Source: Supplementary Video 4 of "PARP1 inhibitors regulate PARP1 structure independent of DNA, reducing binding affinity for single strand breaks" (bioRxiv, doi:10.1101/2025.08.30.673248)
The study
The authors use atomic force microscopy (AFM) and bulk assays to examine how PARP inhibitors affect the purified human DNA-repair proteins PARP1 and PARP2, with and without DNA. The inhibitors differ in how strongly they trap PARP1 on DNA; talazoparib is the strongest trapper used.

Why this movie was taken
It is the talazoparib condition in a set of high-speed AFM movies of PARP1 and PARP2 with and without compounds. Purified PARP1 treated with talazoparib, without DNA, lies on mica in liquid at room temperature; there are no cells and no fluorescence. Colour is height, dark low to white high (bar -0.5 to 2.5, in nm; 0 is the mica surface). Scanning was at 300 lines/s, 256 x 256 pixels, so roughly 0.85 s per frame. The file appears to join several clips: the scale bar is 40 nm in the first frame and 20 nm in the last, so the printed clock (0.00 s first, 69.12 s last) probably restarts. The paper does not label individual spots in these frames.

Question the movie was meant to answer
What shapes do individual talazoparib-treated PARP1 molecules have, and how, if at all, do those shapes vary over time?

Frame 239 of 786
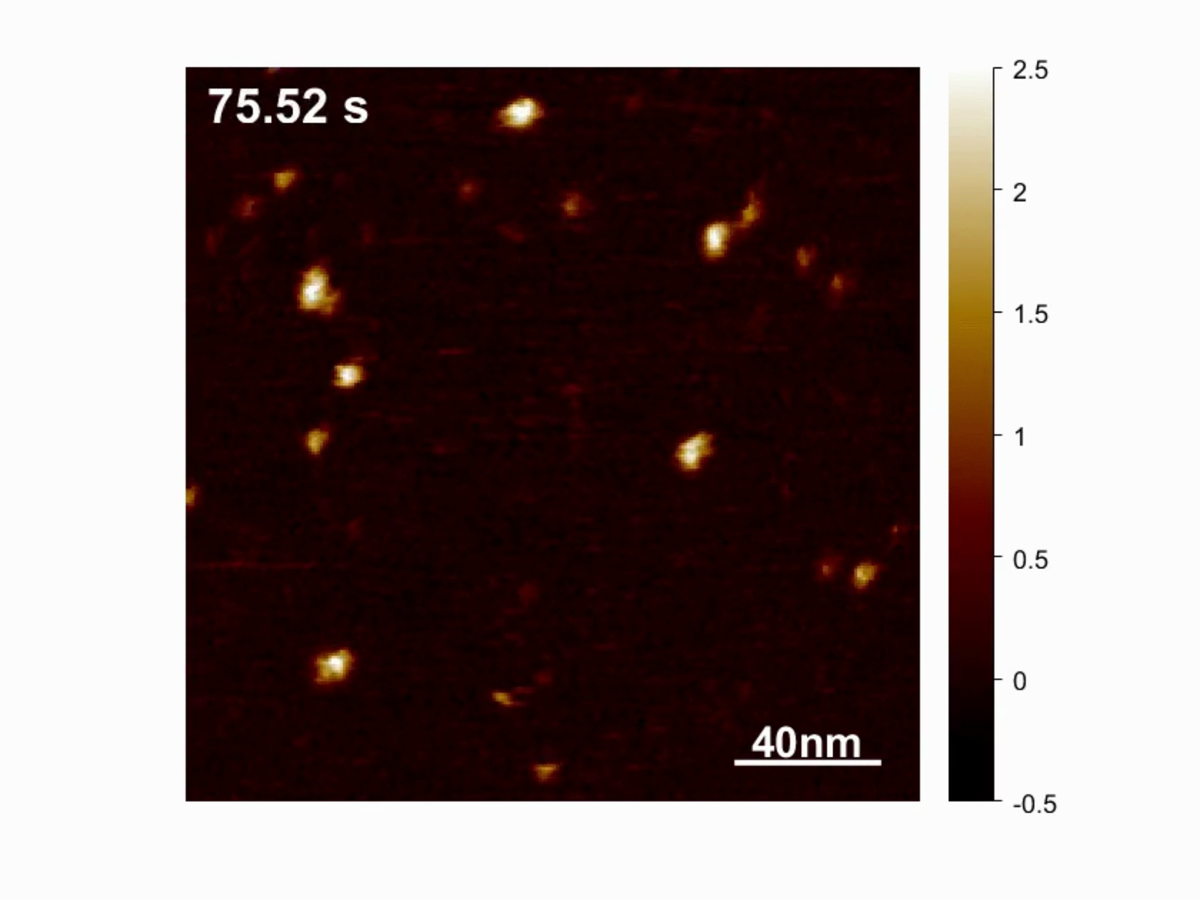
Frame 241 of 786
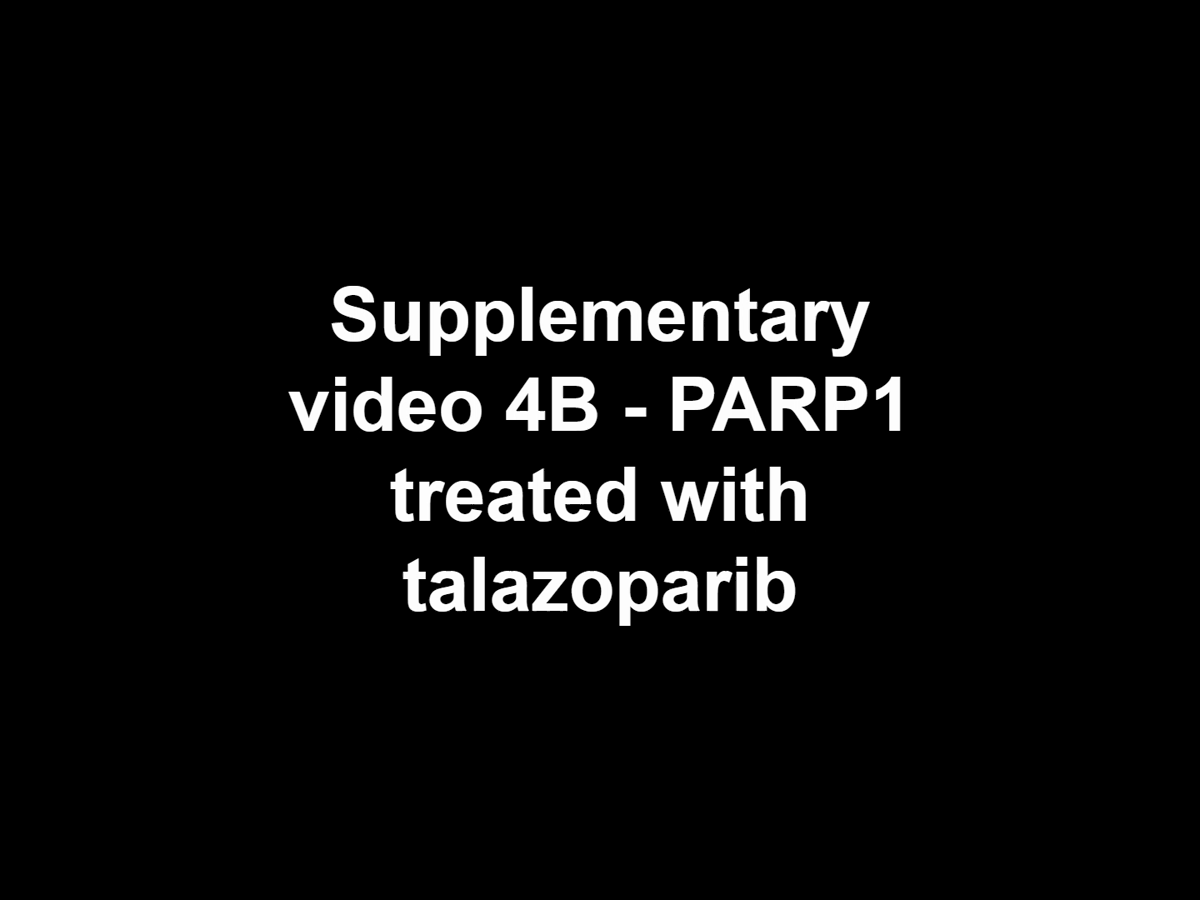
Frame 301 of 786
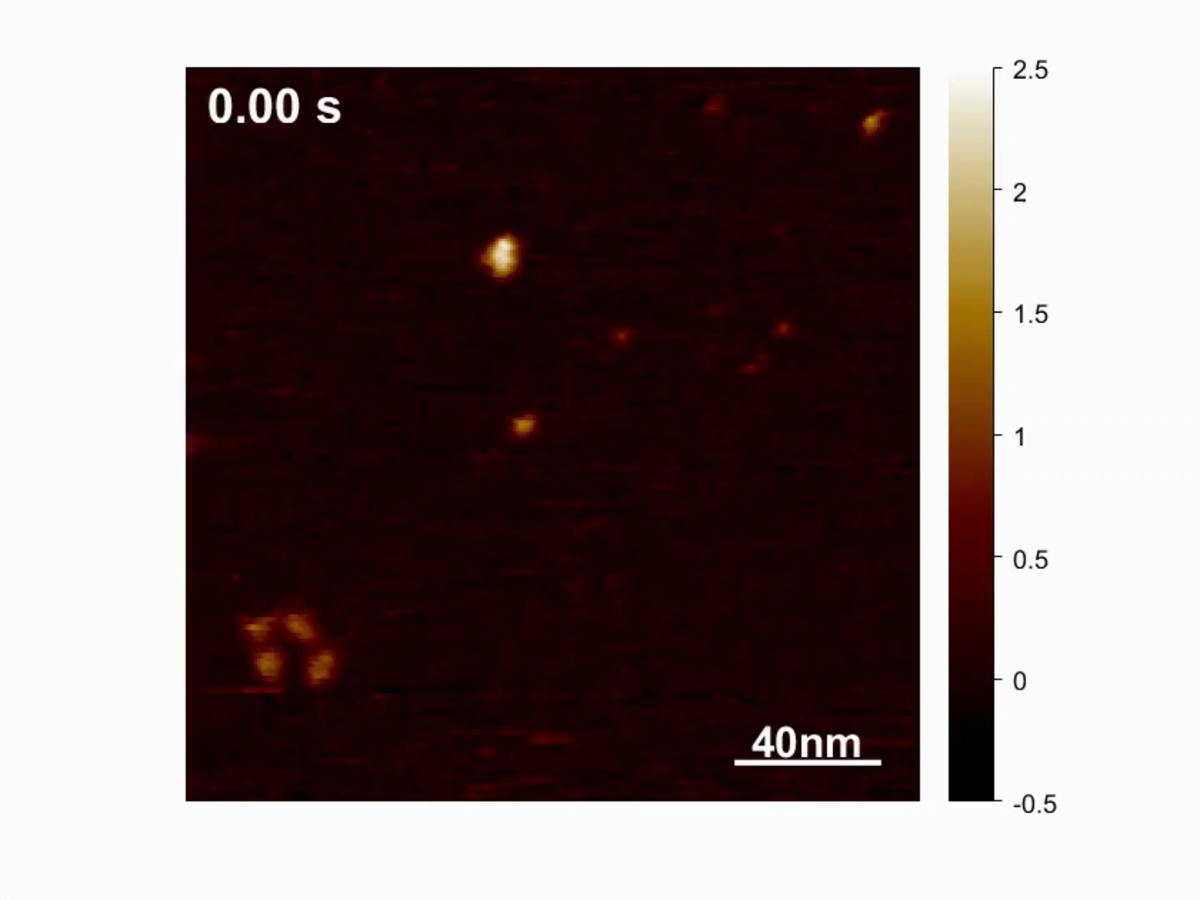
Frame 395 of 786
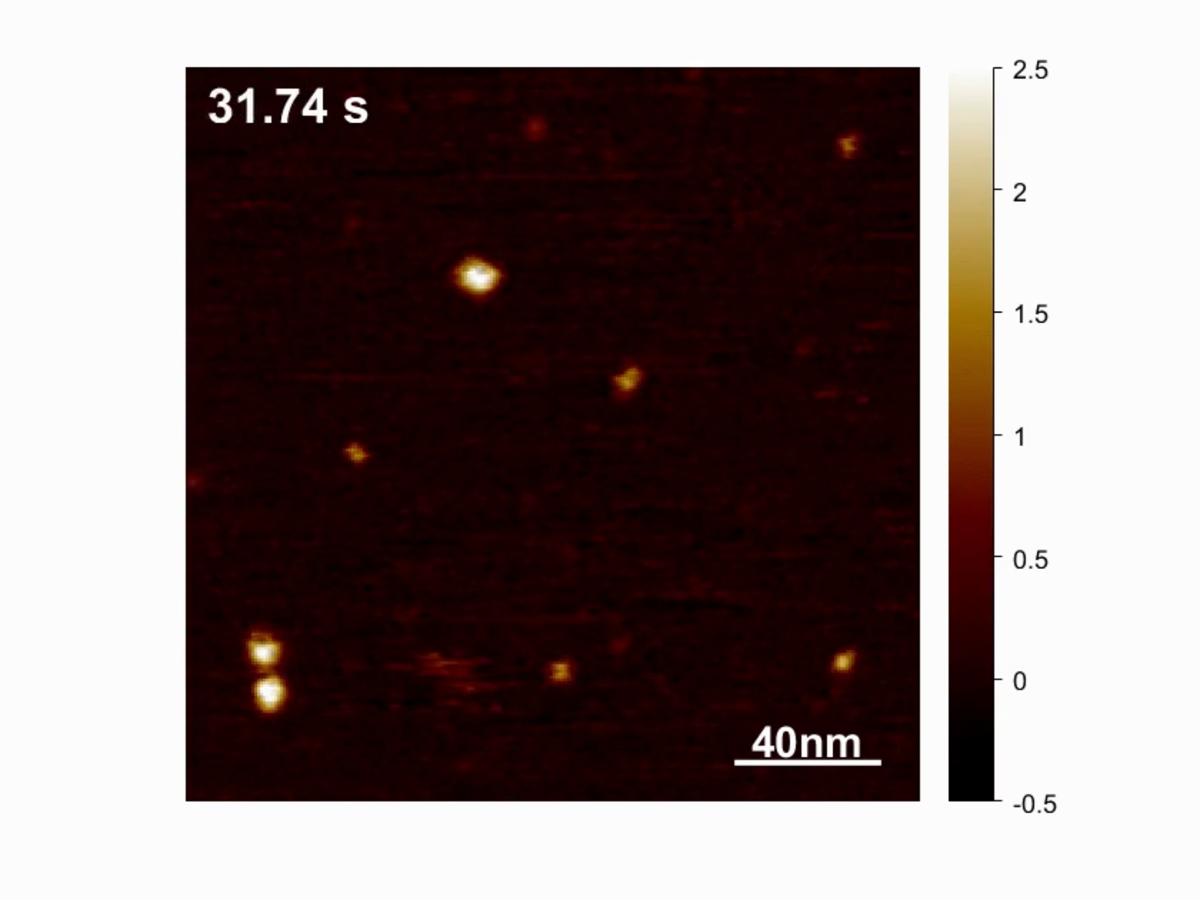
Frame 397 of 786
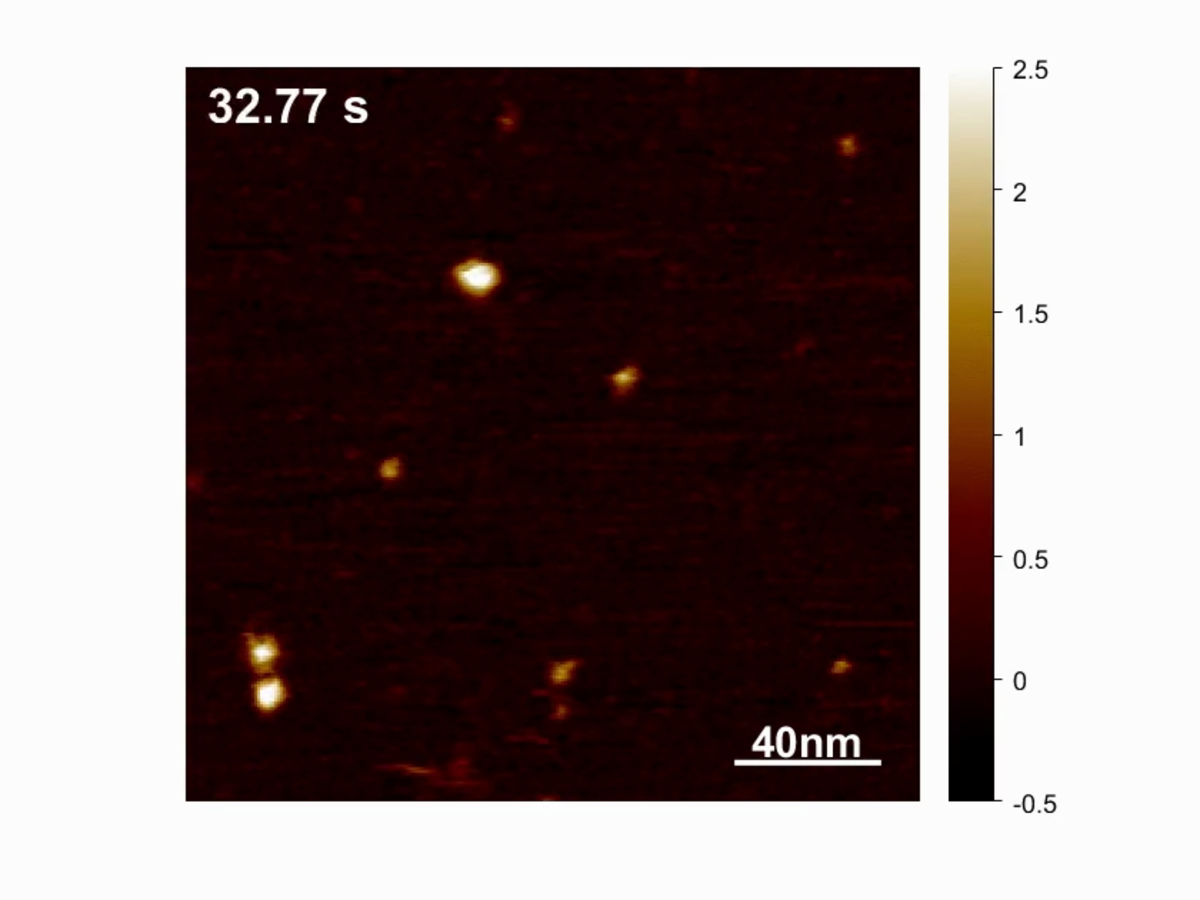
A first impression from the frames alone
Four low lobes condense into two tall lobes in about one second, in two equal halves. Frames: at 0.00 s four separate lobes about 1.3–1.7 nm high lie in a ring-like group about 27 nm across. By 1.0 s (notes), and clearly at 2.05 s, two lobes about 2.3–2.5 nm high and about 11 nm apart sit at that site and last to the end of the clip, with no reopening. Each is close in size to the compact particle in the same field. Knowledge: PARP1 domains without DNA are linked flexibly. Inference: two molecules each packed two low lobes into one compact body at nearly the same time, so this may be a direct view of compaction with the drug bound and no DNA. Simultaneous closing of both halves would be odd for independent molecules and might point to coupling between them, or to a shared trigger such as the tip or surface attachment.

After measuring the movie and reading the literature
Four low lobes are probably a doubled pair
In one single scan, four low blobs that seem to fold into two tall ones look more like the same two proteins recorded twice at about half height, side by side along the scan line, than like drug-driven folding, although the raw data needed to prove this are not available.

This rests on one event in one scan (1 of 33 in clip 4B), and the decisive test, separate trace and retrace height channels, cannot be run on a rendered movie.

The event is in the pixels. In the opening scan four low lobes lie at lower left; one scan later, at 1.02 s, two tall lobes occupy the site and stay to the end. Frames 301 and 303 are the same scan.

The heights speak against folding. The low lobes peak at 1.2-1.4 nm and the tall ones at 2.3-2.4 nm, a ratio of just over one half, yet three of the four low lobes are as broad as the tall ones. Volume is roughly kept: 287 and 285 nm3 at a 0.3 nm threshold, but 231 and 262 at 0.5 nm, so only to about 10-15%. The upper two lobes share scan rows within 0.2 nm and the lower two within 0.8 nm; row profiles of the two scans correlate at 0.95, column profiles at 0.29. Two rigid copies of the later pair, shifted along the scan line, reproduce the scan with R2 0.74-0.76 and weights near one half; shifts at right angles give at most 0.10.

The simplest reading is one pair recorded at two sideways positions and averaged in height. The coincidence that two molecules closed together in equal halves then needs no biology. Doubling along the scan line is what the measurements show; tip pushing and trace/retrace averaging are inferred.

Several results count against this. The paper mentions no averaging of passes. The separations differ (11 and 14 nm), background noise is not reduced, an unrelated particle fits the lower half nearly as well (0.70), and a rotated four-lobe image matches the row profile nearly as well. No clear repeat was found in the first scans of the other 24 clips; clip 4A has only a faint doublet, whose link to the later single particle is assumed. A real closing therefore keeps about 18%.

The paper describes Video 4 as static, circular PARP1 with some two-lobed or extended molecules, and its model lets PARP1 exchange between extended and compact forms. The passages and figures examined do not show this event. Each tall lobe has about the volume plotted for one treated PARP1, so the pair is probably two compact molecules. The nearest paper opened, PMC10077026, reports poorer retrace tracking and distortion of mobile samples. This one scan should not be counted as an extended state or as compaction until the raw channels are checked.

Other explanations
1. Real closing of two extended PARP1 molecules or one dimer, about 18%. For: volume roughly kept; each tall lobe (about 145 nm3 by box) is near the talazoparib mean for one PARP1 in Fig. 1B (about 150 nm3 by eye); the paper's model has PARP1 exchanging between extended and compact. Against: 1 event; two molecules must act in one scan, along the fast axis, with 3 of 4 low lobes as broad as a whole compact molecule; Fig. 1B shows untreated PARP1 about three times larger than treated, but here volume barely changes.
2. Running average over successive scans, about 4%: background correlation falls smoothly with lag (0.197, 0.155, 0.132); no earlier scan exists to check.
3. Protein landing, about 3%: no clear volume rise at any threshold up to 0.3 nm; at 0.5 nm a 13% rise (231 to 262).
4. Rearrangement of four separate small particles, about 3%: not separable by these data except by the copy fit.
5. Steady double tip, about 1%: the neighbour in the same scan is single.
6. Colour cross-fade of two video frames, about 1%: lobe colours lie on the colour bar as well as in other frames (7.6 vs 7.3-8.6).

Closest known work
PMC10077026 (opened, passages) is nearest: retrace imaging has larger feedback error than trace, and mobile samples are distorted by line-by-line recording. Same: class of artefact. Differs: the passages read describe no half-height doublet.
PMC7496922 (opened, passages): lateral tip forces detach streptavidin from biotin on DNA origami. Differs: detachment, not side-to-side displacement.
PMC9359980 (not opened, abstract): real dimerisation of Photozipper by HS-AFM.
Other searches gave nothing closer. Nothing biological is left as new; only one worked example of a likely recording artefact.

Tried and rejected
Line-interlacing test: mixed sign (0.69 upper, -0.43 lower), uninformative. Rotation null for the row profile: not discriminating. Orientation of transient equal-height pairs: excess along x in this movie (202 x, 92 y, 92 diagonal) and Video 1, not in Videos 2, 3, 5, 6; confounded by streaks. Generic-particle null for the copy fit: passes for the upper half only. Volume conservation to 1%: withdrawn, threshold-dependent. General first-scan fault: withdrawn, no clear case in 24 other clips. The detector was not shown to find the frame 301 event in its printed list and misses fainter events such as frame 61, found by eye, so its zero counts are weak.

